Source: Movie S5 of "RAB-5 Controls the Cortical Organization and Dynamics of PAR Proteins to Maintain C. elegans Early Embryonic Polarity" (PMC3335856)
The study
The authors deplete endocytic regulators by feeding RNAi, mainly the small GTPase RAB-5 (a regulator of early endosomes), and test whether this affects polarity of the early C. elegans embryo, including the PAR proteins at the cell cortex.

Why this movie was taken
It shows the RAB-5-depleted condition during the polarity maintenance phase, for comparison with a wild-type embryo at the same phase and with embryos at the earlier establishment phase. The embryo expresses PAR-6::GFP, which reports PAR-6, one of the anterior PAR proteins; brighter means more PAR-6::GFP signal. Imaging is by TIRF microscopy, which detects only fluorophores within about 200 nm of the coverslip, so the view is of the cortex, not the cell interior. Single greyscale panel, one channel. Images were taken every 1 s and are played at 10 images per second; the file has 232 frames. No clock or scale bar is visible in the frames supplied. The paper's figures place anterior to the left; this is not stated for the movie itself.

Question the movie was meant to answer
When RAB-5 is depleted, how is PAR-6 distributed at the cortex during polarity maintenance, and how does its signal change over time?

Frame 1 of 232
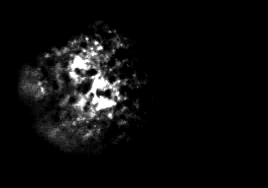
The cortex of an early C. elegans embryo, probably the one-cell zygote, is holding PAR-6 in coarse, uneven patches rather than a smooth sheet. PAR-6 normally works with PAR-3, the kinase PKC-3 and CDC-42. During establishment, actomyosin flow carries these anterior PARs away from the future posterior. During maintenance, PKC-3 keeps PAR-2 and PAR-1 off the anterior membrane, PAR-1 helps exclude the anterior complex from the posterior, and CDC-42 stabilises PAR-6 at the cortex; in wild-type zygotes PAR-6 clusters then become less prominent and a diffuse pool dominates (PMC5563072). RAB-5 drives early endosome formation and fusion, so depleting it tests whether endocytic traffic helps keep PAR-6 in place.

Here PAR-6::GFP is concentrated in large, connected patches near the middle of the visible cortex, so bright that differences within them are lost. Small puncta surround them and become sparse toward the presumed posterior. Beyond that there is no signal at all, so low PAR-6 can't be told from cortex lying outside the evanescent field or dim signal cut off by the display. The presumed anterior is dim and hazy, perhaps because the curved cortex leaves the field there. Sharp, rounded gaps interrupt the patches; they may be membrane lacking PAR-6, or places where yolk granules or vesicles exclude it or the membrane lifts away. Whether the patches are stable or turning over can't be told yet.

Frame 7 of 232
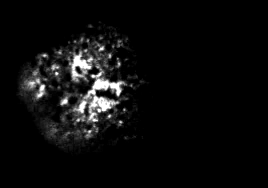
The PAR-6 patches last for seconds, but their contents and edges are being remodelled. The two large central patches stay in place over these 6 s while the upper one narrows and the lower one breaks from a solid mass into grains and short strands. Meanwhile, PAR-6 foci brighten over several seconds toward the presumed anterior, one near the pole and another beside a rounded gap. Loss in one place with gain in another argues against uniform bleaching or a whole-cell focus shift. PAR-6 is probably exchanging with the cytoplasm and regrouping as the actomyosin cortex deforms, but local membrane movement into or out of the evanescent field could look the same.

Most rounded gaps keep their positions, so they are probably not brief fluctuations in PAR-6 binding. The gap within the lower patch lengthens toward the posterior, as if membrane lifted or a granule shifted there. Small puncta change too quickly to track. There is no net movement of the PAR-6 region along the axis.

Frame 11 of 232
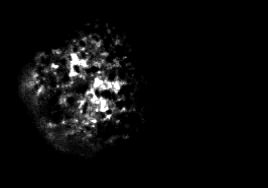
PAR-6 keeps redistributing within seconds while the large patches persist, so a long-lived patch does not mean a fixed set of molecules. Over these 4 s, the bar of PAR-6 on the posterior side of the lower patch breaks from a nearly solid mass into grains. The two anterior foci that had brightened, near the pole and beside a gap, fade in place, while another anterior focus strengthens and a row of puncta brightens along one flank. Fading without a visible track suggests PAR-6 release to the cytoplasm or cluster dispersal, although local membrane lifting remains possible. Neither shows that RAB-5 loss is the cause.

The gap in the lower patch, which I described as lengthening, now resolves into two rounded gaps divided by a thin PAR-6 strand. That favours neighbouring granules or vesicles excluding PAR-6 over a single growing depletion zone. The posterior cortex stays sparse.

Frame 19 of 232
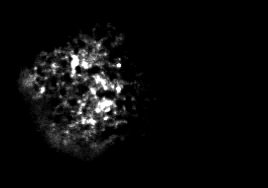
PAR-6 is breaking from connected patches into separate clusters, with local gains as well as losses over these 8 s. The upper patch, which wrapped around a gap, loses most of its foot over the last few seconds and splits into a bar and a separate cluster. The lower patch's upper arm and the bridge between its arms thin into beads, while its other arm gathers into a compact mass. At the posterior border, a small focus brightens progressively and persists, and the streak near the anterior pole shortens into a round spot.

Brightening beside dimming again fits local regrouping, probably through PAR-6 exchange or clustering by cortical contraction, more than bleaching. Lost molecules can't be traced into the new clusters, and membrane height could still contribute.

The strand dividing the two gaps in the lower patch has disappeared, leaving one elongated gap, so my neighbouring-granule reading is weaker. Most gaps hold position, giving no sign of bulk cortical flow, and the posterior stays mostly PAR-6-poor.

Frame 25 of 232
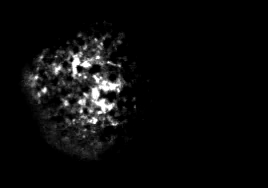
PAR-6 is reassembling into connected patches, so the fragmentation I described was one phase of ongoing remodelling, not steady loss of the domain. Over these 6 s, the beaded upper arm of the lower patch fills into a continuous band along the elongated gap. From about the midpoint, the bead at the gap's anterior end enlarges each second until it meets the lower mass. The gap stays largely in place, so PAR-6 is building up around it rather than being carried along the axis by bulk flow. Recruitment from the cytoplasm, or clustering as the cortex contracts locally, probably drives this.

The focus near the anterior pole dims, then brightens again at nearly the same site. That could be renewed PAR-6 binding, but also membrane moving in and out of the evanescent field. The posterior-border focus I called persistent faded within a second or so; a thin strand later appears beside its site. The posterior remains PAR-6-poor, so despite this turnover the asymmetry holds for now.

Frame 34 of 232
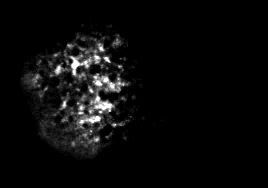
PAR-6 is leaving the bridge it had just built, so the reconnection lasted only seconds. The mass at the anterior end of the elongated gap shrinks within about 2 s, thins to a strand, and is reduced to separate small beads by the end. The patch's upper arm then breaks into grains, while its lower arm stays bright. Because the two arms differ, dissociation or cluster dispersal is probably local; slight membrane lifting at the gap's edge could also contribute.

PAR-6 gathers elsewhere: a row of foci flanking the lower patch consolidates into a short bar over the last few seconds, and the upper patch condenses into a node with arms running between rounded gaps. Those gaps barely move, suggesting that whatever excludes PAR-6 there helps shape the patches. Near the anterior pole, the recovered focus fades to a thin streak. The posterior stays PAR-6-poor apart from a thin beaded strand at its border, so the asymmetry still holds without bulk flow.

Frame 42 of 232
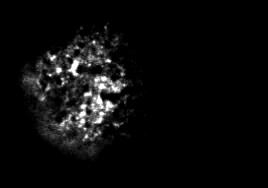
PAR-6 is rebuilding the bridge it had just lost, so this site has now assembled, come apart and partly reassembled. Over about 5 s, the bead at the anterior end of the elongated gap enlarges into a wedge and links a neighbouring strand to the lower patch; that strand then pulls back into a separate short bar. Repeated gathering at one site suggests a local cortical scaffold or contractile focus that recaptures PAR-6, although cycles of membrane height remain possible.

The lower arm, bright last time, shrinks and becomes grainy. The flanking bar loses its middle within about 3 s, while a column of beads builds up between small gaps. The upper node briefly wraps a gap, then loses that arm and becomes a compact bar. As PAR-6 there thins, two gaps appear to join, so their outlines partly reflect PAR-6 loss and not only fixed obstacles. The posterior stays PAR-6-poor, and its border strand shortens.

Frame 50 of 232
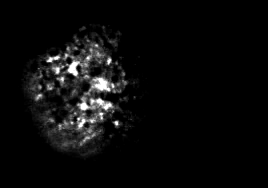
PAR-6 is concentrating into fewer, denser clusters while the bridge between the lower patch's arms gives way again. Over these 8 s the grains of the upper arm fuse into one compact mass, and one bead of the flanking column grows into a bright focus as its neighbours weaken. The wedge at the gap's anterior end lasts about 4 s, then shrinks into a row of foci along the gap's edge, leaving only haze between the arms. Gathering with local depletion beside it suits contraction of the underlying actomyosin, or PAR-6 clustering, though neither is visible directly.

PAR-6 also refills the space between the two gaps that had joined beside the upper node, which supports reading part of their outline as changing PAR-6 occupancy. On one flank, beads line up into an oblique strand, perhaps a cortical fold or filament bundle. The posterior-border strand fades, then a compact focus forms near its site within about 3 s; beyond it the posterior remains PAR-6-poor.

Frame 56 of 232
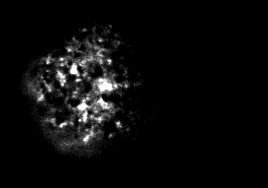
PAR-6 keeps condensing into compact clusters, but the sites differ in stability. The bright focus beside the lower patch, which grew from a bead in the last interval, stays put for all 6 s, and PAR-6 builds a short bar extending from it. The upper node also holds its place while shrinking to a small triangle. Such sites probably have a longer-lived scaffold, such as PAR-3 clusters or contractile actomyosin, with PAR-6 exchanging on top.

Elsewhere, regrouping is quicker. Near the anterior pole, a focus brightens into one of the densest clusters within about 3 s, then loosens and dims. Two foci anterior to the upper node join into one elongated cluster over about 3 s, and beads on the flank align into a curved bar. The upper arm of the lower patch loosens into grains, then tightens again, while the lower arm narrows to a wedge. The oblique strand shortens into a thick bar, which fits local gathering better than the stable fold I suggested.

The posterior-border focus dims and recovers nearby, and there is no clear bulk flow along the axis.

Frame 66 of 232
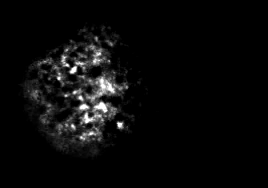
PAR-6 shifts its weight between the two arms of the lower patch: the compact upper arm loosens over about 5 s, leaving a grainy field with a brighter oblique strand, while the lower arm shrinks to a small focus and then regrows into a dense wedge over the last few seconds. These opposite changes across one gap point to local control, probably contraction or PAR-6 clustering and exchange, though nothing here shows PAR-6 passing between the arms.

The upper node and the focus beside the lower patch still hold their sites while changing size, so they remain the best candidates for scaffolded clusters. The elongated cluster anterior to the node lasts about 8 s, then collapses to a bead within 2 s, suggesting abrupt dispersal or membrane lifting rather than bleaching.

The posterior-border focus, previously intermittent, brightens by mid-interval and stays compact. PAR-6 can therefore hold an isolated cluster at the domain edge, while the cortex beyond remains PAR-6-poor.

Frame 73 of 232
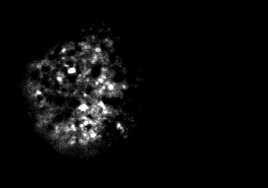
PAR-6 is dispersing from both arms of the lower patch while the two longest-lived clusters hold. The upper arm fills in for a second, then breaks into foci. The regrown wedge of the lower arm narrows to a thin strand along the gap's edge, so this time the arms weaken together, and the opposite shifts I described are not a fixed rule. The focus beside them absorbs or outlasts its neighbours: small foci on its anterior side vanish within about 3 s, a strand briefly links it to a neighbouring bar and breaks, and it becomes a compact mass. This, with the stable upper node, supports scaffolded sites that retain PAR-6, probably through PAR-3 clustering or local contraction.

The neighbouring bar splits into beads around a small gap, and a flanking row lasts about 4 s before loosening. Near the anterior pole, a focus reappears beside a gap. The posterior-border cluster frays into a short, dimmer beaded strand, yet the cortex beyond remains PAR-6-poor.

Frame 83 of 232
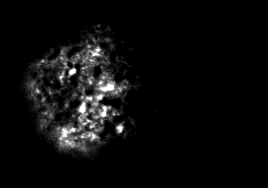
PAR-6 is gathering again in the lower patch, so the joint weakening of its arms was temporary. The lower arm thickens from a strand into a wedge over about 5 s, then narrows within 2 s. The upper arm stays granular longer and draws into a dense bar only in the last couple of seconds, as foci reappear along the bridge site. This staggered timing fits local clustering or contraction, but most of the domain brightens by more than a tenth in those same two seconds, so part of the final gain may be a change in illumination or membrane height.

The upper node and the focus beside the patch keep their sites while changing shape, further supporting scaffolded clusters with a deformable outline. On the flank, PAR-6 lines up into two short bars lying along the presumed axis; they break up after about 5 s, and a broader cluster then brightens nearby. That flank gains about a quarter, more than the rest of the domain, so some local gathering is likely. Transient cortical folds or filament bundles could align the bars.

The frayed posterior-border strand rounds up into a compact, brighter focus within about 3 s and persists.

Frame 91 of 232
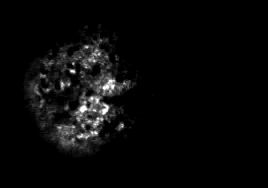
PAR-6 is loosening from dense clusters into a finer network around small gaps, but signal over the whole domain also falls by about a fifth, mostly in one 2 s step early in the interval. A step that sudden and widespread is probably illumination or membrane height, so fading alone can't be read as dispersal; the changes of shape are better evidence. The upper arm's new bar splits within about 3 s and stays grainy. The lower arm contracts to a spot, then spreads into an arc over the last few seconds, while beads below it line the posterior edge of the domain and partly encircle gaps. This could be cluster dispersal with PAR-6 rebinding around granules or vesicles, or cortical relaxation. The broad flank cluster fades to haze, much of it together with the rest of the field.

The focus beside the patch stays dense and becomes rounder. The upper node shrinks, nearly disappears, then returns as a small bar at the same site, so it is less continuously stable than I suggested; its return fits a local scaffold that recaptures PAR-6.

Near the anterior pole, PAR-6 partly rings a gap late in the interval. The posterior-border focus dims and elongates.

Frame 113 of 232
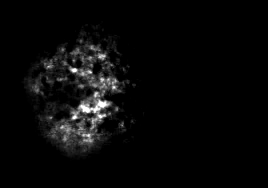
PAR-6 shifts its densest gathering to the anterior side of the lower patch over these 22 s, while the upper arm disperses. The long-lived focus stretches into a thick oblique bar within about 2 s, roughly doubling in length, stays long until about 7 s, then thins and reorients. Meanwhile the lower arm condenses from grains into a compact mass, foci fill the space between, and by the end the two form one continuous band. I treated that focus as a compact scaffolded site, but its stretching and merging suggest a deformable region of PAR-6 clustering, perhaps shaped by local actomyosin contraction or membrane folding.

Over the first 10 s the whole domain brightens and dims by about a tenth from one second to the next, probably an illumination effect, so only changes that outlast it count here. The upper arm briefly curls around a small gap, then loosens into grains and never recondenses. Gain beside loss again argues against bleaching alone, though a transfer of molecules isn't visible. The upper node weakens and rebrightens at its site, fitting local recapture. The posterior-border cluster brightens, then breaks into faint grains, so PAR-6 isn't retained stably there.

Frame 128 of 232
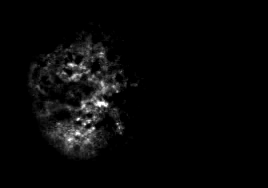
PAR-6 is leaving the band it had just assembled, unevenly along its length. The anterior end rounds up within about 2 s, a thin strand briefly spans the middle at about 5 s, and by about 8 s that link has broken into grains. The posterior end stays dense throughout, ending as a short bar, while PAR-6 makes small arcs and rings around gaps beside it. Local dispersal or relaxation of a contractile cortex probably explains this, with retention where PAR-6 clustering is stronger.

The bright cluster beside the upper gaps, probably the upper node, spreads into strands, dims, and then PAR-6 partly encircles an elongated gap over the last few seconds. That favours redistribution along gap margins over a fixed compact scaffold. Dense signal is now less extensive, so some net cortical loss or bleaching is possible, although foci strengthen on the lower flank. The posterior-border grains re-form a beaded cluster, supporting repeated local capture; the cortex beyond stays PAR-6-poor.

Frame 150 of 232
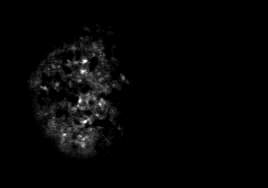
PAR-6 is now leaving even the densest part of the lower patch, so the stronger retention I inferred at its posterior end was temporary. That bar weakens over about 7 s, regathers into a thick mass by about 11 s, and opens into a granular network within the next 4 s. A smaller focus re-forms at about 18 s, then loosens. Repeated capture with shrinking clusters probably reflects pulses of local clustering or contraction, although membrane height could also cycle.

PAR-6 gathers at the patch's anterior edge as the mass disperses, then thins into a strand beside a gap. Near the anterior pole, PAR-6 holds a short curved strand for roughly 15 s, with a bright head at about 11 s, as if bound along a fold or filament bundle. Around the upper gaps, the partial ring dissolves early, and two compact foci appear late and last at least 4 s.

The domain as a whole loses about a quarter of its signal in these 22 s. It has been dimming several times faster since about 85 s than over the minute before, and steady bleaching alone should not speed up like that. Net cortical loss of PAR-6, or cortex drawing away from the coverslip, probably contributes. The posterior-border cluster largely disperses, and another focus appears along that border.

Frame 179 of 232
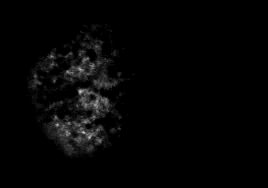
PAR-6 still gathers briefly into dense clusters, but each disperses into a finer, grainier sheet, so the cortex ends with few strong foci. The two foci beside the upper gap join into a bar within about 5 s, pull into an oblique strand by 15 s and a thin line by 24 s, then give way to a broad granular patch. That sequence fits PAR-6 clustering along a transient cortical fold or filament bundle, then relaxing, though neither structure is visible.

In the lower patch, a dense anterior corner and a flanking bar form by about 5 s and break up over the next 5 to 10 s. PAR-6 later regathers around a small gap, and a weaker focus returns near the old corner, suggesting repeated local capture. Anterior to the patch, a PAR-6-poor area widens, through net dissociation or membrane lifting. Weaker peaks could reflect bleaching, dispersal or both. The posterior-border focus fades, yet the cortex beyond stays PAR-6-poor.

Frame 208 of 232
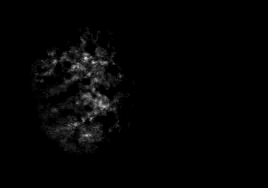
PAR-6 still forms new clusters this late, so the fine, grainy sheet I described was not an end state. In the lower patch, PAR-6 gathers within 5 s into a dense mass and an arc around the small gap, disperses by 10 s, and regathers as scattered foci before condensing at the patch's posterior side by about 27 s. At the upper gap's edge, a focus appears by 10 s and lengthens into a short bar by 19 s. It fades almost completely at 21 s, returns at 23 s, fades again and is back as a round focus by 28 s. A site that empties and refills every few seconds favours recapture of PAR-6 by a local scaffold or membrane fold over a stable cluster, although membrane height could flicker there too.

A beaded PAR-6 strand reconnects the upper and lower patches by the end, and a faint oblique band partly refills the widened anterior PAR-6-poor area, so that loss was at least partly reversible. The lower flank instead fades towards haze, keeping one short bar. Most clusters are smaller than early on, through cortical loss, bleaching or both.

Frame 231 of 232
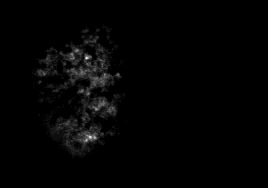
PAR-6 is still being captured and released at recurring cortical sites, with no bulk flow of the domain along the axis. The lower patch's posterior mass tightens into a bright ball at about 3 s, spreads by 9 s, tightens again at about 14 s and is mostly grains by the end: two pulses about 11 s apart. PAR-3 oligomers, which recruit PAR-6, also exchange within about 10 s in wild type (PMC11383301), so rapid exchange is plausible; repeated contraction could do the same.

At the upper gap's edge, the focus spreads into a short bar by about 10 s. At 15 s a small ring with a bright spot appears, persists for about 4 s and fades, and a focus is back near the site at the end. The ring probably marks PAR-6 around a granule, vesicle or membrane fold; nothing here identifies it as endocytic. The lower flank, which I described as fading towards haze, builds a cluster of bright foci, so local recruitment continues. The anterior band thins again, leaving that area PAR-6-poor.

RAB-5-depleted cortex thus shows PAR-6 on the presumed anterior and middle throughout, in patchy, fluctuating clusters that end much dimmer than they began. The far posterior never gives signal, so exclusion there can't be measured. Bleaching, membrane height and true cortical loss remain unseparated.

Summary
The zygote keeps anterior and posterior PAR proteins apart through mutual exclusion at the membrane, while CDC-42 and PAR-3 help hold PAR-6 at the cortex. In this RAB-5-depleted embryo, PAR-6 starts (0 s) in large, connected patches mid-cortex, with sparse puncta toward the presumed posterior. By 33 s these patches have fragmented into nodes, bars and beads around PAR-6-poor gaps. Up to about 110 s, clusters assemble, stretch and disperse over roughly 2 to 10 s, often returning near the same sites. As the central patches weaken, signal on one flank rises, peaking near 80 s. From about 85 s the whole domain dims faster, and from about 127 s a finer, grainier network dominates, although new foci still form up to 230 s. The domain shows no bulk flow along the axis, so local exchange, clustering or contraction probably drives the remodelling.

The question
PAR-6 is asymmetric but uneven: clusters and gaps fill the anterior and middle cortex and thin out toward the presumed posterior (frames 1, 34, 66). The far posterior is at display black, whereas the wild-type maintenance movie shows a dim posterior sheet, so this movie can't say how well PAR-6 is excluded there.

Over time, small clusters change within seconds, but the overall pattern persists longer than in the wild-type embryo. Its similarity to itself falls to half in about 24 s (first 40 s) and 17 s (next 40 s), against about 10 and 8 s in wild type; after about 120 s the two are alike. Wild type also shows smaller, more discrete puncta. This suggests slower PAR-6 remodelling without RAB-5, but it rests on one embryo each, perhaps at different moments of the phase. Mean domain signal falls to about 30% by 195 s, against about 50% in wild type. The faster dimming after 85 s and the flank's temporary gain argue against bleaching alone, and wild-type PAR-3 also falls to about half during maintenance (PMC11383301), so part of the decline may be normal.

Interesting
1. PAR-6 repeatedly gathers near the same sites, especially the lower patch and the edges of the upper gaps. Longer-lived PAR-3 clusters or contractile foci could recapture it. Confidence is moderate for the recurrence, low for the mechanism. Two-colour TIRF with PAR-3 or myosin NMY-2, plus single-molecule tracking, would test this.

2. Rounded gaps are the most stable feature: over the first 80 s about half still have a gap at the same place after 20 s (about 15% by chance), against a quarter in wild type. Granules or enlarged vesicles may exclude PAR-6, or the membrane may fold or lift away. Confidence is moderate that the gaps are structured, low on their identity. A membrane marker with yolk or endosome markers would separate these, since lifted membrane would lose both PAR-6 and membrane signal.

3. PAR-6 forms isolated clusters at the posterior border (65 s, 127 s) that disperse without visibly spreading beyond. They could be PAR-6 briefly escaping exclusion before PAR-1 activity or low CDC-42 removes it. Confidence is low. Imaging with PAR-2, in wild-type and RAB-5-depleted embryos, would show whether they lie inside the PAR-2 domain and are more frequent without RAB-5.

